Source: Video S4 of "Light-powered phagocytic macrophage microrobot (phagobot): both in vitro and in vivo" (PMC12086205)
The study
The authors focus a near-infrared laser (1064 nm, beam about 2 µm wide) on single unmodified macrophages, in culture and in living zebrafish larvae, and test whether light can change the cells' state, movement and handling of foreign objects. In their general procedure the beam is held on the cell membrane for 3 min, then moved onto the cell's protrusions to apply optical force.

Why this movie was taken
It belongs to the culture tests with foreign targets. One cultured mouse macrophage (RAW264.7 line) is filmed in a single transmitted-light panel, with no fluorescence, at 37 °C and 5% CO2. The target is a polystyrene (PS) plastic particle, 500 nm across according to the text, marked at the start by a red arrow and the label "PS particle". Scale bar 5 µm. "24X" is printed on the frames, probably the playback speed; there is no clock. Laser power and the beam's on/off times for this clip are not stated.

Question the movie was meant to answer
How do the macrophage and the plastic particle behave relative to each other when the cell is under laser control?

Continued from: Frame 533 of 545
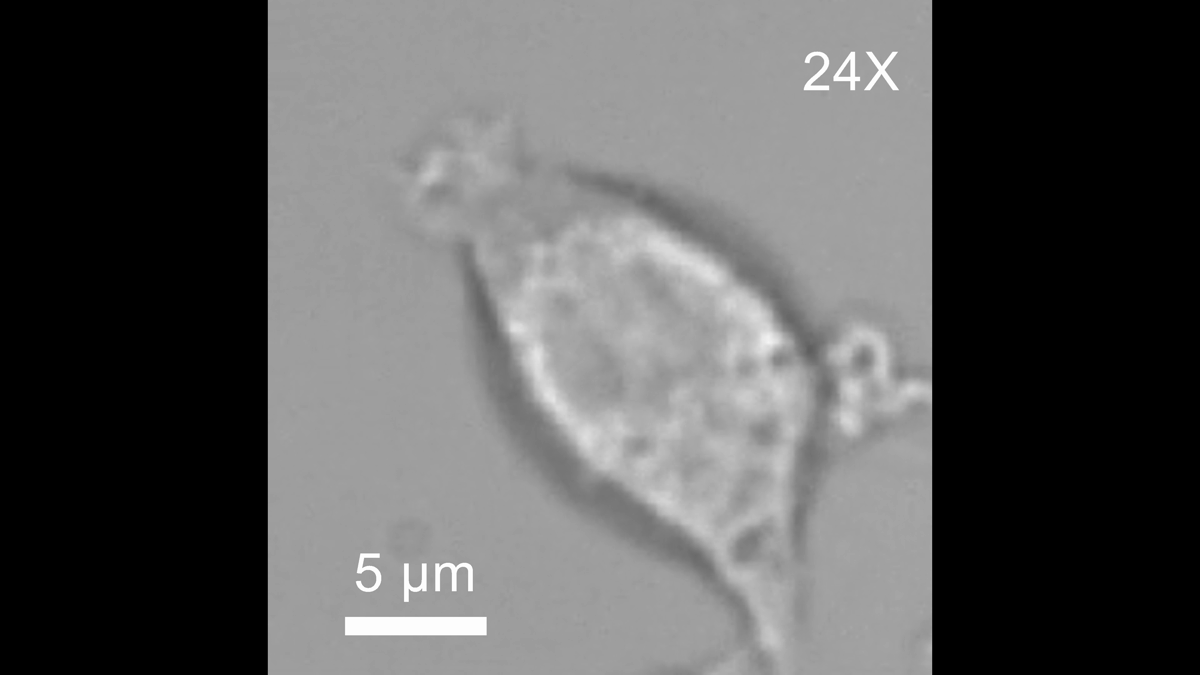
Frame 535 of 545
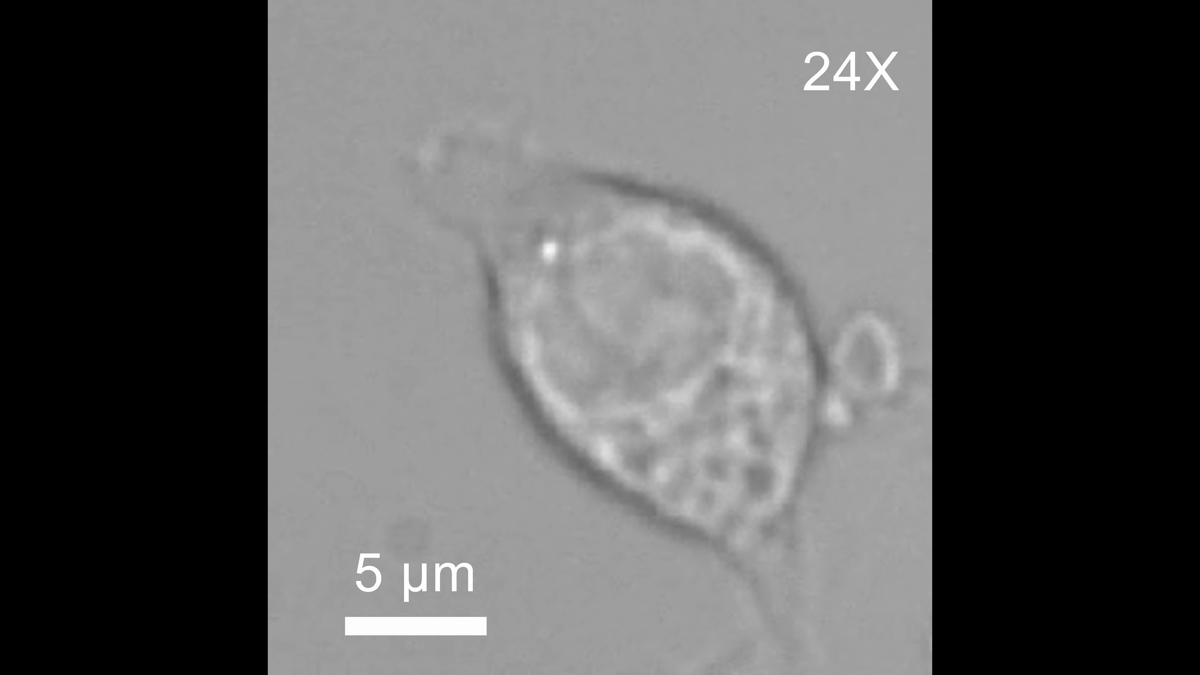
The macrophage probably kept its organisation here. It is nearly still at first, then its border, nucleus, vacuoles and neck all change within a single frame step, as a refocus or cut would produce.

The new plane shows a rounded nucleus about 7 µm across. Many round compartments, roughly 0.7 to 1.2 µm wide, crowd the cytoplasm between it and the neck, consistent with the active macropinosome and endolysosome system of a macrophage. The flank fold appears as an oval ring about 2 by 3 µm, so its curled membrane persists. The neck and the opposite-pole ruffle are only faint. The body looks shorter and rounder again, so the elongation, the outward border shift and the smaller flank loop in the frame 533 note were probably largely focal.

The granule beyond the nucleus returns, and a bright spot lies at the flank lobe's base, much as at frame 489. Both are roughly bead-sized, but neither was followed from the capture site, so uptake remains unproven.

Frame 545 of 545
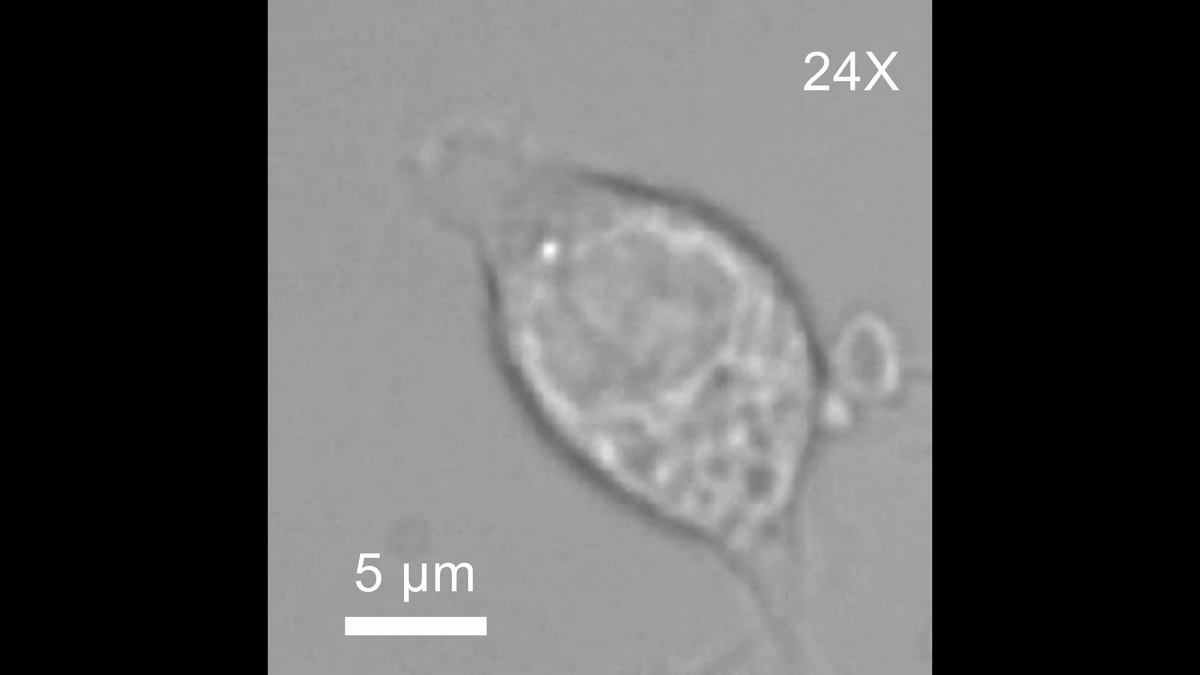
The macrophage holds its shape and polarity to the end, with almost no movement inside it. The nucleus, the granule beyond it and the bright granules and dark compartments between nucleus and neck keep the same positions and much the same sharpness. The only clear gain is a slight brightening of cytoplasm near one flank border. Over so short an interval this says that the cell is not visibly transporting vesicles, and that no new bead-like body comes into view. None of the granules was followed from the capture site, so none can be called the bead.

The flank ring, the bright spot at its base and the opposite-pole folds barely move, so these membrane structures are stable over this interval, with no visible new protrusion or withdrawal.

Overall, the movie shows the macrophage extending membrane to a nearly stationary bead and then continually remodelling its protrusions. Contact and folding around the bead are supported, but internalisation is not shown, and without beam timings the laser's contribution cannot be separated from spontaneous ruffling.

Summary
Macrophages explore with actin-driven membrane, fold it around particles that their receptors bind, and pass the resulting vesicles to lysosomes. Frames give the times because no clock is shown. At frame 73 this polarised cell had a looped protrusion about 1.3 µm short of a free bead. By frame 133 its tapered pole had filled with granular cytoplasm, but the gap remained. Between frames 133 and 193 a thin fold grew out and curled around the bead, which moved less than 0.2 µm and was still visible inside the loop. The bead was lost from view in one abrupt step at frame 194, and the loop crumpled by frame 233. The capture-side membrane then persisted as a folded protrusion, and cytoplasm filled its neck by frames 337–339. A flank outpocketing formed and withdrew by frame 399. By frame 461 a folded lobe had replaced it, the neck had drawn back into the field, and a faint veil had spread at the opposite pole. The cell ended stable at frame 545. Abrupt refocusing, cuts and frozen frames limit any claim about speed or vacuole fusion.

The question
The movie answers this partly. The macrophage goes to the bead rather than the bead to the cell: the bead stays almost still through frames 73–193 while the cell's fold reaches and curls around it. Contact and partial wrapping are therefore supported. By frame 279 the bead's original position is clear of membrane and empty, which fits its being carried off with the folds. A second free speck had vanished by frame 255 too, however, so flow or drift could also explain it. Sealing and uptake are not shown. The bright spot in the neck appears about 4 µm from the bead's last position and then stays within about 1 µm (frames 235–513), and no later granule was followed from the capture site. Laser control cannot be judged here either, without beam position or timing. In the same authors' activation clip (Video S1), an irradiated macrophage sends out protrusions on the lit side while its unlit neighbour stays round, so light-evoked protrusion is plausible, but that is one pair of cells.

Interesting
1. The flank protrudes again near one site: a clear pocket (frame 339) withdraws, then a folded lobe appears (461) and a curled fold persists as a ring (545). The cortex there may stay weakened or signalling-active, or the beam may have moved there. I am fairly sure of the protrusions, unsure of the cause. Test: image F-actin, myosin and membrane with logged beam position.

2. Round compartments crowd the cytoplasm between nucleus and neck (frames 339, 545), and one beside the nucleus keeps a rim about 2.4 µm across from frame 234 to 339. They could be macropinosomes or endolysosomes gathered toward the active side. I am confident they exist, but not that the laser increased them, since focus changes their visibility. Test: fluorescent dextran and a lysosome dye in z-stacks, with and without light.

3. A bright granule beyond the nucleus keeps reappearing in nearly the same place (frames 233, 339, 545) while membrane spreads at that pole. It may be an anchored lipid droplet, dense vesicle or earlier-ingested bead. It shows only in some focal planes. Its recurrence is fairly certain, its identity is not. Test: lipid dye, fluorescent beads and single-particle tracking.

